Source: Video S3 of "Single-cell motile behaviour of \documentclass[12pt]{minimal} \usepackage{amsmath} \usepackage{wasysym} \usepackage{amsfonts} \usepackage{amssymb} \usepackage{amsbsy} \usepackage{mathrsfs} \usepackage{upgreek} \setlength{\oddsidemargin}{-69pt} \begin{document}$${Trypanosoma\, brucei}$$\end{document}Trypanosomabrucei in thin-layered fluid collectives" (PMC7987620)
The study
The authors spot concentrated procyclic (tsetse fly stage) T. brucei on 0.4 % agarose gels, where the colony spreads outwards in finger-like projections (the "social motility" assay), and track single cells inside the projections.

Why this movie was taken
It appears to be the tracking attempt in the original, larger-scale assay, made with a fluorescence stereo microscope before the downscaled version. A small fraction of AnTat 1.1 cells expressing the red fluorescent protein tdTomato (shown as bright grey/white) is mixed with non-fluorescent wild-type cells, so most cells present are not visible. The exact fraction and frame interval for this movie are not given. A line drawn by the tracking software (Imaris) is coloured by instantaneous speed, from blue (0) to dark red (25); the unit is not printed, probably µm/s as in the paper's figures. Single panel with a grid; scale bar 50 µm.

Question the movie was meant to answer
How does an individual trypanosome move within a colony projection, in path, direction and speed, over time?

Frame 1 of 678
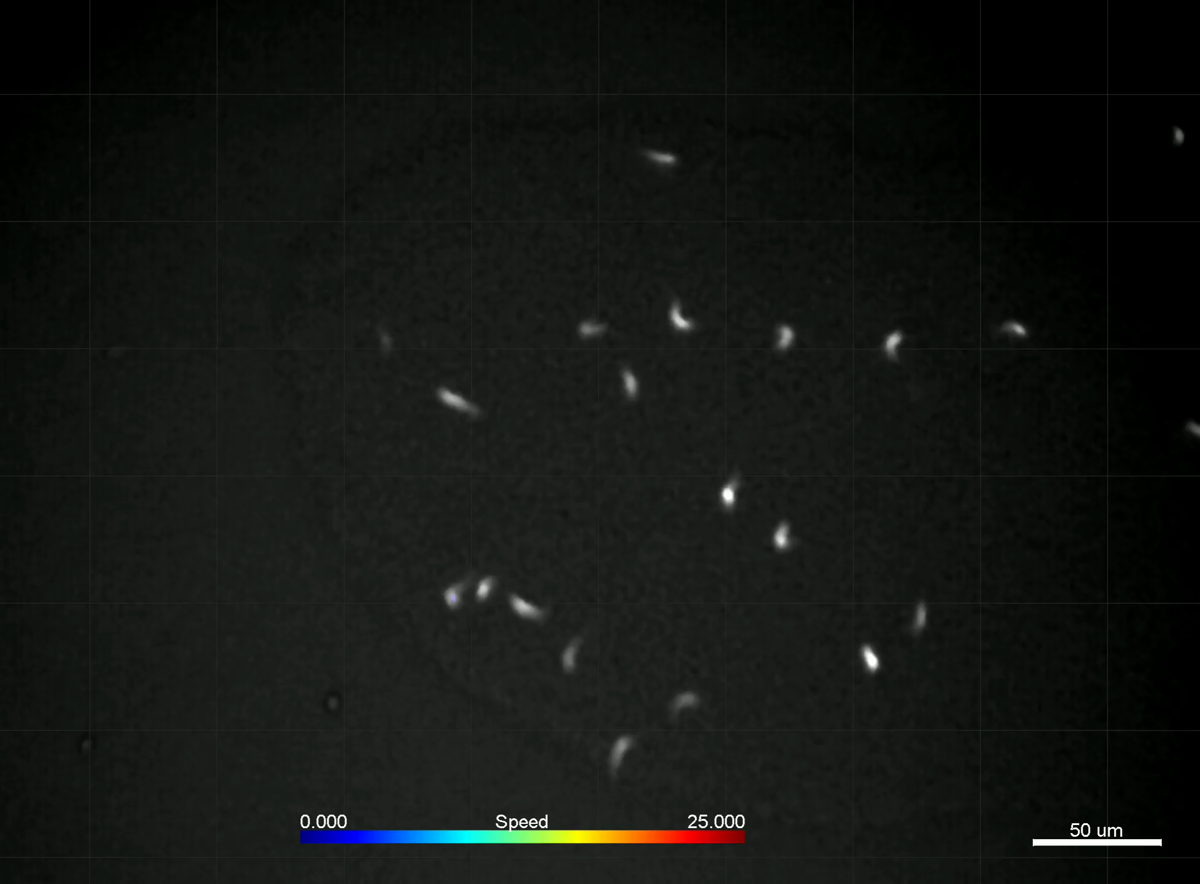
Procyclic trypanosomes, the tsetse-midgut stage of *T. brucei*, are swimming cells packed into a thin fluid layer on agarose, where the colony advances as finger-like projections. Each cell has one flagellum, attached along its body and extending past the anterior end. From other work, dynein-driven bending waves usually start at the flagellar tip and travel backward, pulling the cell forward tip-first as the body twists and deforms; reversed beats, with the proximal flagellum often locked in a curve, bend and reorient the cell (PMC6737910). The film asks whether, among many neighbours, this produces persistent travel, frequent turning or local wandering, and at what speed.

About twenty cells expressing tdTomato are visible, scattered and pointing in many directions, with no sign of common alignment. A faint dark line rounds the tip of the projection and encloses the labelled cells there; it is probably the fluid edge. The layer inside has a fine grain that is weaker outside, as expected if unlabelled wild-type cells fill it, so these few report on a crowd we cannot resolve. Several bodies are curved, one sharply, as expected of a flexible cell bent by its flagellum. Fainter, blurred cells may lie out of focus. The tracking marker sits on one cell in a loose group of labelled neighbours; with no path drawn yet, its speed and direction are unknown.

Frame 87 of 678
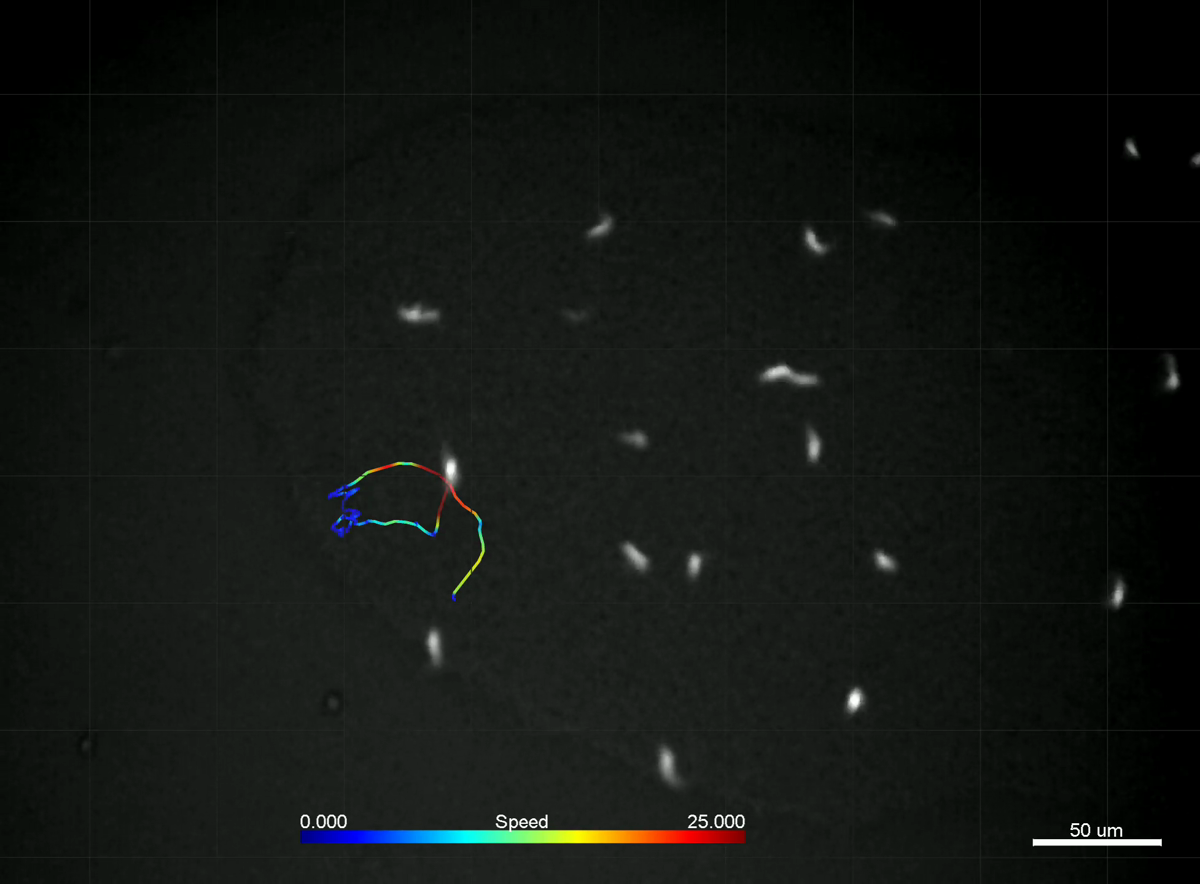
The tracked trypanosome alternates between swimming and staying put. It first runs along a curved path of roughly 100 µm in only about 10 frames, with segments from mid-scale to the top of the speed range, then spends most of the interval wiggling at near-zero speed within some 20 µm. Its body points in different directions there, so the flagellum is probably still beating, with the waves reorienting the cell rather than carrying it forward.

This stall happens only about 7–20 µm inside the dark line bounding the projection, which itself moves outward by about 10 µm meanwhile. The cell first arrives pointing outward. Thinning liquid, surface tension or crowding at the edge may trap it until a turn frees it; a spontaneous switch in beating could do the same. Two labelled cells near the lower margin also linger side by side.

The track finally leads inward, turns sharply and heads at top speed for its earlier route. A labelled neighbour has been hovering at that crossing, and by the last frame the two cells overlap as one long bright body. From here it is not certain which cell the track will follow.

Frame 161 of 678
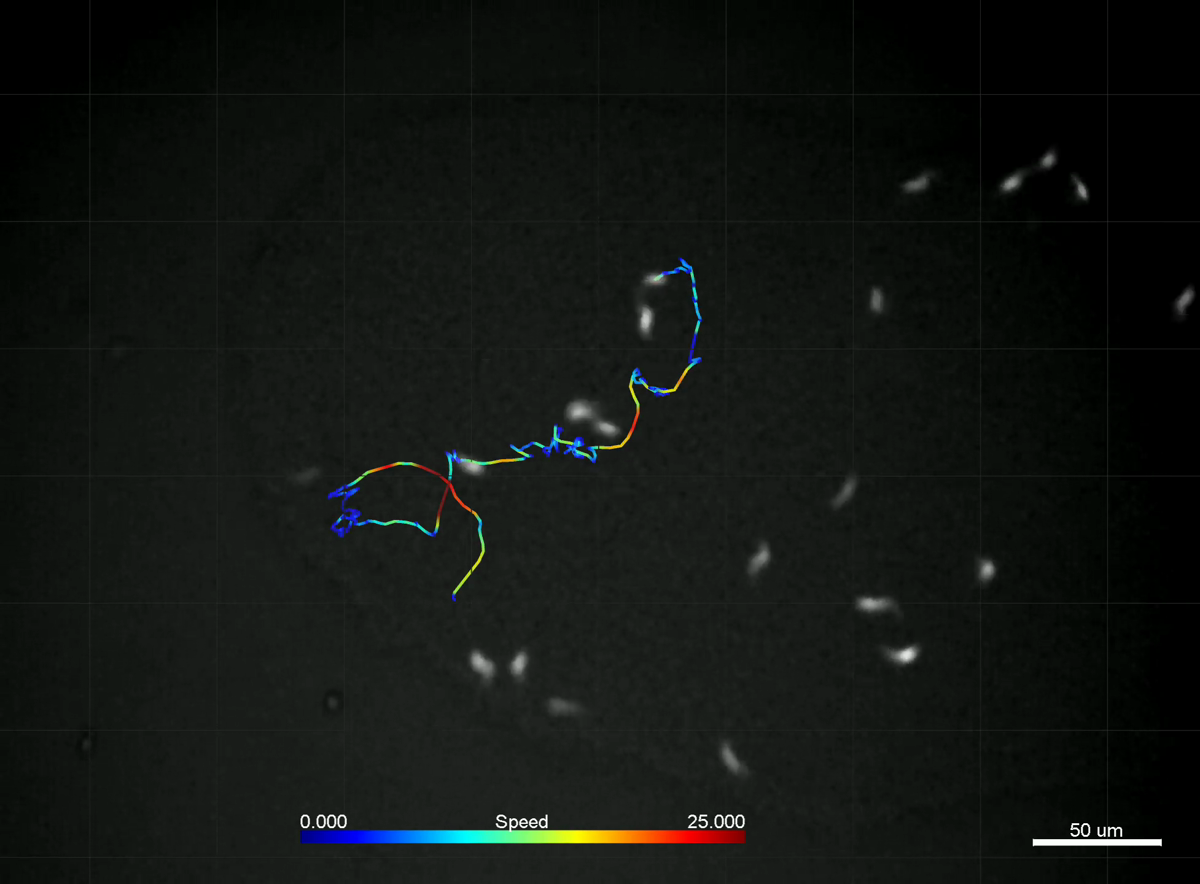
The tracked path again alternates running with local wandering, but it may no longer belong to the same trypanosome. The two cells that overlapped at the crossing separate at once: one swims off quickly up the flank, while the track stays with a cell that pauses where the neighbour had been hovering. If the fast cell simply kept going, the tracker has changed cells here.

The followed cell then runs inward at moderate speed and shuffles through short, mostly slow zigzags within about 30 µm for some 30 frames. This stall lies about 85–105 µm inside the projection's edge, so the edge is not needed to stop a cell. Contacts with unlabelled neighbours, or a switch in flagellar beating that reorients the cell, could each do this; the path cannot separate them.

The cell escapes in a burst reaching near-top speed, pauses at a sharp turn and speeds up again, for a net gain of about 110 µm along a much longer path. At the next corner it meets another labelled cell head on; the two fuse into one bright blob, then part, one going back along the route just travelled and the other onward with the track. A long segment there is marked almost motionless, probably a bridged tracking gap, so passing and swapping cannot be told apart.

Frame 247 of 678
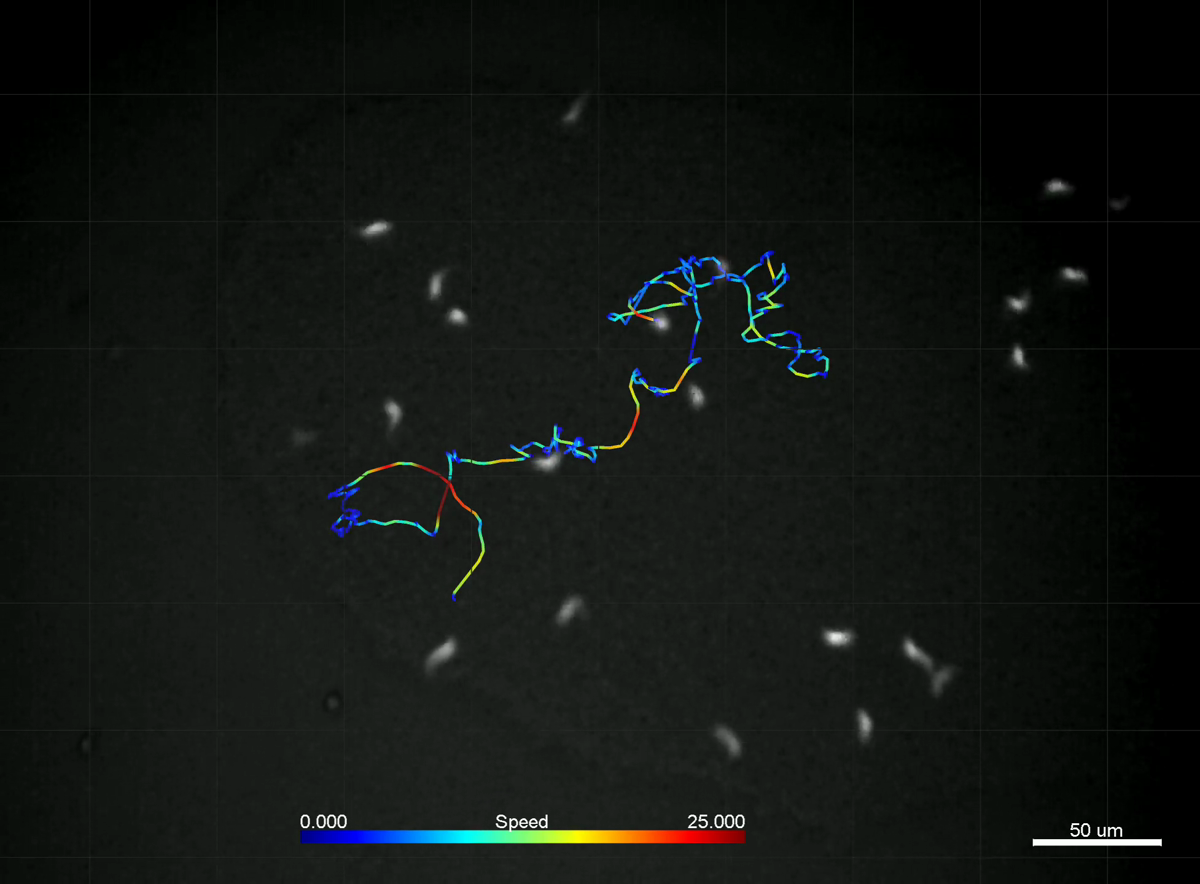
The tracked trypanosome keeps moving, but its turns cancel almost all its progress. Just after the interval begins it meets a labelled neighbour and the two briefly overlap; one then heads back toward the path just travelled while the track goes on into a hairpin, so the cells may have passed or been swapped. It next zigzags up to about 75 µm from its starting point, loops tightly, then returns partly along its own route, ending within about 20 µm of where this interval began. Its path is more than ten times that net gain. Speed is mostly low to moderate, with brief bursts, the last at a sharp reversal near the first hairpin. This differs from the earlier stalls: propulsion continues, but heading does not persist, so the cell searches locally. Probably short spells of tip-to-base beating alternate with reorienting beats, or unseen neighbours deflect it; the track cannot separate these.

Meanwhile the projection's leading flank moves outward by about 10–15 µm, and labelled cells now also occupy the upper left behind it, without a common heading. A faint one lingers near the edge, consistent with, but not proving, trapping there. Labelled neighbours come close at the return and again at the end, so a swap could make the return only apparent.

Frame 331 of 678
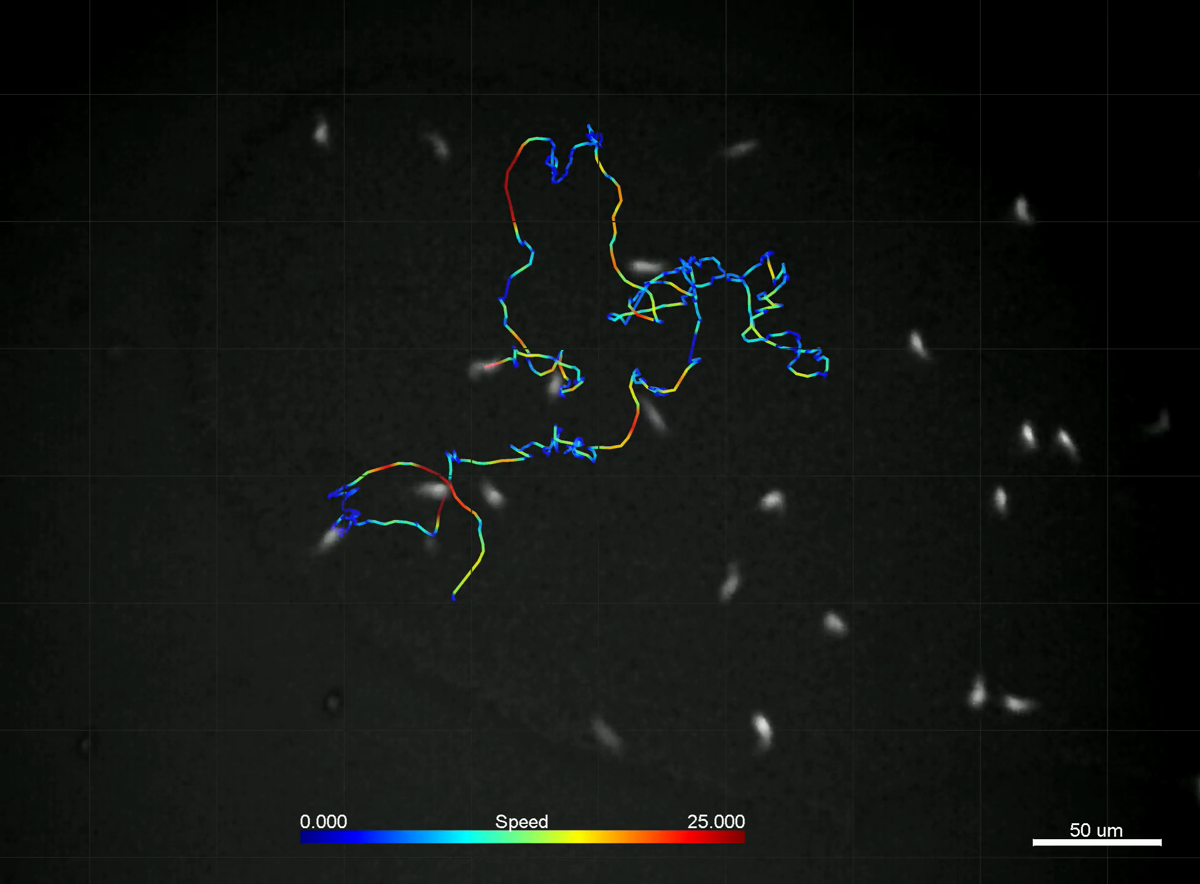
The tracked trypanosome returns to run-and-stall motion, now with runs that carry it well beyond the area it had been searching. It swims about 75 µm outward in about 10 frames, mostly at mid-scale to high speed. It then creeps some 20–25 µm over roughly 35 frames, mostly 15–30 µm inside the projection's upper edge. A faint labelled cell was already there; the two lie against each other for about 20 frames, creep together, then part, one moving inward along the route just swum and the other staying with the track. Sustained tip-to-base beating probably drives the run; contact with this neighbour, the nearby edge or reorienting beats could each explain the stall. The followed cell then curves around and heads back inward, briefly at top speed, before small loops and a fast exit toward the left flank. The outward and inward legs largely cancel, leaving about 70 µm net.

Identity is weak at the long contact, and again on the inward leg, where the track runs into other labelled cells and a slow straight segment is probably a bridged gap. The speed change after the stall could therefore reflect a swap. A labelled cell is repeatedly present near the first stall site, and the leading flank advances by about another 5–10 µm.

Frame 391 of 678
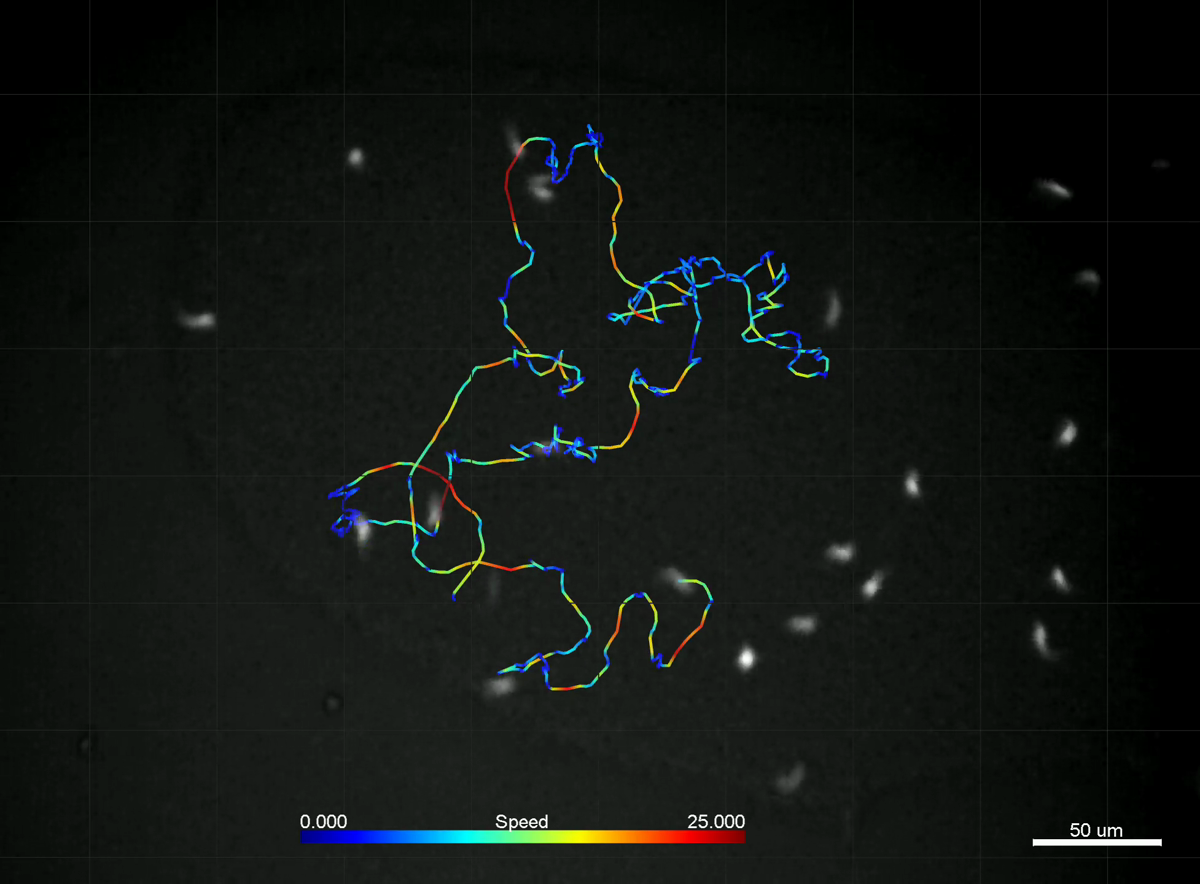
The tracked trypanosome now swims more persistently than in any earlier interval. It covers roughly 370 µm of path for about 115 µm net, a ratio near three instead of more than ten during the local search. It runs down the left flank and curves back across its first route, mostly at mid-scale speed with near-top bursts. Sustained tip-to-base beating probably drives these arcs, while body bending and contacts with unseen neighbours steer them.

The cell stalls only briefly, making a slow, sharp reversal of about 10 frames at the lower-left limit of the labelled cells. It then resumes fast, winding runs. An edge-induced turn would fit, but so would a spontaneous reorienting beat; either way, the cell escaped much faster than from its first stall.

A labelled neighbour lay on the route just as the fast crossing began, so a swap there is possible. At the reversal the nearest clearly visible labelled neighbour was farther off, making the turn itself more trustworthy.

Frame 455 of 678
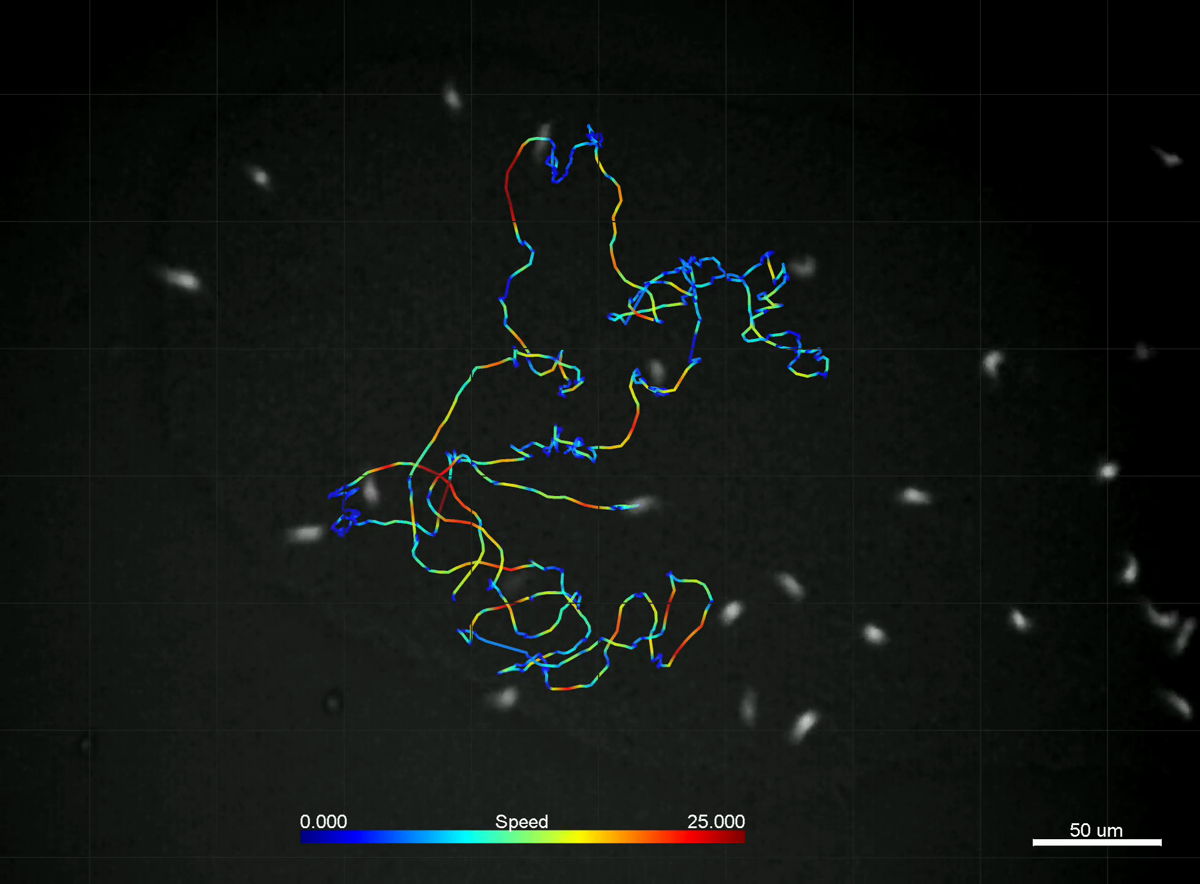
The tracked trypanosome keeps swimming as vigorously as before, but its headings now cancel. It covers roughly 370 µm for only about 35 µm net, so its propulsion is similar and its persistence is not. It doubles back to the lower margin, where it runs up against a labelled cell already lingering there; the two lie side by side for a few frames, then part. The track goes on along a long straight segment, probably a bridged gap made at this contact, so a swap is possible exactly here. The followed cell loops inward, curves up to the earlier crossing point and turns sharply, then swims about 80 µm nearly straight back into the projection, mostly at mid-scale speed. Steady tip-to-base beating probably drives that last run, with a reorienting beat or an unseen neighbour causing the turn before it.

Over the same interval a labelled cell on the upper-left flank creeps outward only about 20 µm, staying some 12–16 µm behind an edge that advances by about 10 µm. Others linger by the first stall site and lower margin. That fits slowing near the edge, though individual variation would too. Two labelled cells elsewhere meet and separate, so contact need not hold them together.

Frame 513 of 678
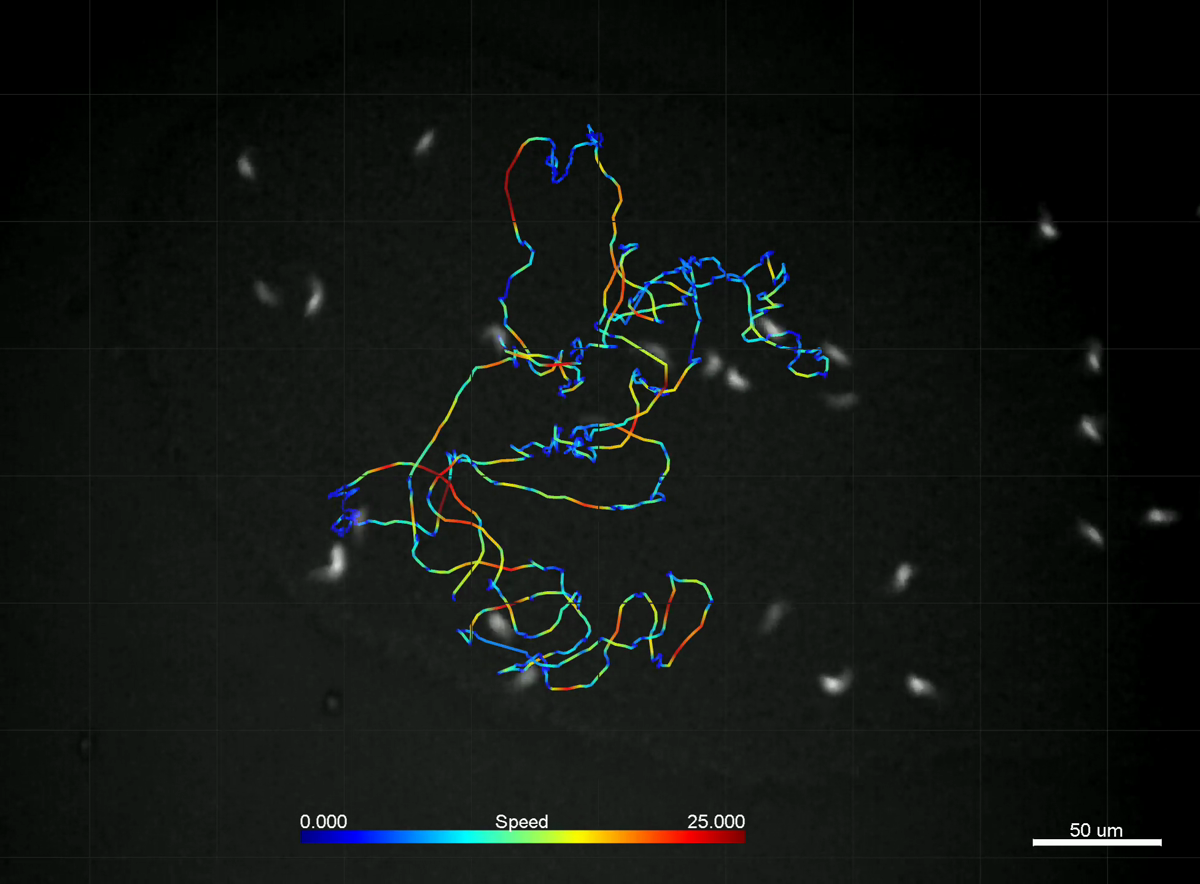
The tracked trypanosome is still swimming vigorously, but it keeps crossing ground it has already covered: roughly 300 µm of path yields only about 85 µm net. It turns back in a smooth arc, then slows into tight zigzags beside its second stall site, leaving within about 15 frames. Two slowdowns there might reflect a local obstacle, such as dense unseen neighbours, or simply coincidence; the place is some 100 µm inside the edge, so edge trapping does not explain it. Sustained tip-to-base beating probably drives the next, faster run outward, until a sharp reversal, still about 60 µm from the edge, sends it back and toward the left flank with a brief near-top-speed burst.

During the outward run the followed cell and a labelled neighbour come side by side and part again within a few frames, just where the track bends sharply. The rest of the excursion could therefore belong to the neighbour.

Elsewhere, two labelled cells come side by side and separate within about 20 frames, again showing that contact need not hold cells together. Labelled cells persist near the first stall site.

